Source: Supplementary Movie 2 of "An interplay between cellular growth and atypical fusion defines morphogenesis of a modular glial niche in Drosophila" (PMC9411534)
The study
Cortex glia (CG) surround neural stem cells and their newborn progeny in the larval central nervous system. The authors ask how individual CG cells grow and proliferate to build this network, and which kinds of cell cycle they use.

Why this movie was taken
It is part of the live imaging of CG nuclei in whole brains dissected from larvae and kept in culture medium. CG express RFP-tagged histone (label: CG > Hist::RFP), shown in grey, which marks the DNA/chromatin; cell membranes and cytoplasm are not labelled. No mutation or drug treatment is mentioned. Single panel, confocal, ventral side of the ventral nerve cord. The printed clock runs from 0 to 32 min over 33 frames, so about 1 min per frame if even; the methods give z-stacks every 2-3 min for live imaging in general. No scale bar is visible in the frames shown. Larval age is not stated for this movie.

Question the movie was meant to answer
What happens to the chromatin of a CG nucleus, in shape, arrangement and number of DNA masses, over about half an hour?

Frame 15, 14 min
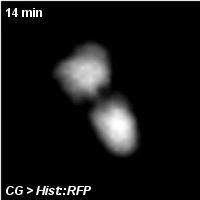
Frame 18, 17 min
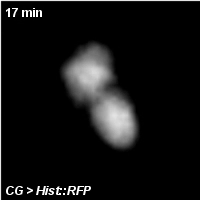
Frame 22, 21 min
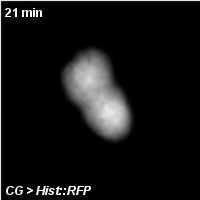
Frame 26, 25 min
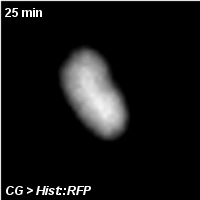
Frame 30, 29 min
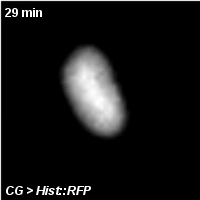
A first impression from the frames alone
Fully separated anaphase sets come back together into one lasting, single-looking nucleus. Seen: two sets with a clear dark gap (frames 5-17) approach, touch at frame 18, look continuous by about frames 20-22 and do not reopen to frame 33. Both outer ends move inward, so swelling alone does not explain the joining. Known: endomitosis can follow chromosome segregation without division, but often leaves several nuclei. Inference: segregation is undone after anaphase, giving one polyploid nucleus, either through one shared envelope or by fusion of two nuclei. Two pressed or stacked nuclei, possibly in separate daughter cells, would also fit, because envelope and membrane are unlabelled.

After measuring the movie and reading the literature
Separated chromosome sets rejoin into one apparent nucleus
In one glial cell of a fly larval brain, two chromosome sets pull apart, come back together within about 15 minutes and end as one smooth nucleus-like body, which is what the authors made the movie to show and call endomitosis; whether one envelope encloses it was not tested.

What the movie cannot show comes first. Only histone is labelled, so one envelope, one cell and raised ploidy are untested, and the evidence is one cell.

The event itself is real. The two chromosome sets of a cortex glial cell move apart to about 71 pixels (roughly 5 um) by frame 8, with an empty gap at frames 5-14. They return, touch at frame 18, and from frame 26 form one smooth ellipse that does not reopen. The first reading needs two adjustments: the last trace of a boundary goes at frames 25-26, not 20-22, and the inward movement is mostly of the lower outer end (about 25 pixels against 7). I found no splicing, and no saturation when the sets join. Signal falls about 12% and area about 8% during the joining, so some overlap in projection is possible.

None of four divisions in Movies 3, 4 and 5 ends in one body. Yet three of the four show daughters coming partly back toward each other: the Movie 3 pair, the lower pair of Movie 5, and the Movie 4 pair, which touch with a lamin edge between them. Return alone is therefore not proof of a single nucleus.

What sets Movie 2 apart is loss of any waist or dip. Two overlapping round nuclei keep a simulated waist of 0.74-0.82, whereas the movie gives 0.94-1.0. The same simulation cannot reject nuclei pressed flat with a gap near or below 0.1 um. In Movie 4 the lamin rim is clear only after about half an hour, while here the sets meet 13 minutes after separating, so joining before envelopes close is plausible. This compares different cells.

The best explanation is endomitosis with restitution into one nucleus, about 68% likely. Two flattened neighbouring nuclei are the main rival, at about 25%. The cause is unknown.

The paper already says this. It describes rare cases of segregation 'with the DNA collapsing back into only one nucleus', citing this movie and Fig 3f, which shows the same cell. A referee had trouble following the evidence for endomitosis and asked for more markers; the authors kept the claim as rare. Elsewhere, one-nucleus outcomes of endomitosis are an accepted category, and failed divisions in human embryos end in one nucleus, two separated or two side by side.

The observation is therefore correct and not new. The useful residue is a caution: in this cell the single-nucleus reading rests on histone alone, and a lamin marker in such an event would test it.

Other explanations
1. Two daughter nuclei pressed flat, each with its own envelope, in one syncytial cell or two cells (about 0.25). For: 3 of 4 control divisions show partial return, and 1 of 4 (Movie 4) reaches contact with a lamin peak of 134-213 grey levels at the histone edge, frames 72-76 (a bright punctum adds to it). A 1-2 px gap (about 0.1-0.15 um) under 3-5 px blur gives a dip of only 0.87-0.92, and a smaller gap would not show. Against: dip 0.94-1.0, loss of the notch and one elliptical outline; the Movie 4 pair keep an intensity step.
2. Fusion of two complete nuclei (about 0.04): not separable from restitution without lamin; early contact disfavours it.
3. Stacking at different depths (about 0.03): for it, the 12% signal and 8% area dip; against it, the lost waist and signal recovery.
4. Drift, focus or splicing: no support.

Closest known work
Nearest: PMC9411534 (opened), the source: same cell, same event, same conclusion. Nothing is left as new in the event; what I add is timing, unequal movement, and the partial return of daughters in its control movies.
PMC5818001 (opened): Drosophila subperineurial glia; endomitosis 'can produce mononucleate or multinucleate' cells, but the SPG product is multinucleate.
PMC5484709 (opened): human haploid embryos with failed cytokinesis show a single nucleus, two separated or two side-by-side nuclei; cites megakaryocytes whose daughter cells move backward. Similar reversal, different cell.
PMC6706241 (opened): anaphase cells revert to a metaphase-like state when Cyclin B is not degraded; chromosomes stay condensed, under experimental block.
PMC9957731 (opened): restitution endomitosis and nuclear fusion in giant cancer cells; in restitution there, chromosomes fail to separate.
PMC3021501 (opened): says megakaryocyte endomitosis interrupts karyokinesis and cytokinesis.
PMC9129049 (not opened, abstract only): C. elegans intestine, binucleation.

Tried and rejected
Duplicate or spliced frames: none found. Saturation hiding a gap: none at frames 18-22. Simple swelling: the lower outer edge retreats about 25 px. Drift: moves both sets alike and cannot close the gap. Round overlapping nuclei: simulated waist does not fit. Flat-pressed nuclei: the same simulation cannot reject them. Complete hidden seam: not seen at frames 29 and 33. Repeat: not found in Movies 3-5. PMC1853238 searched for this outcome, no match; a search for later cortex glia papers gave nothing relevant. Segmentation of Movie 4 merged neighbours or missed the dim daughter, so its contact is judged from crops and line profiles.

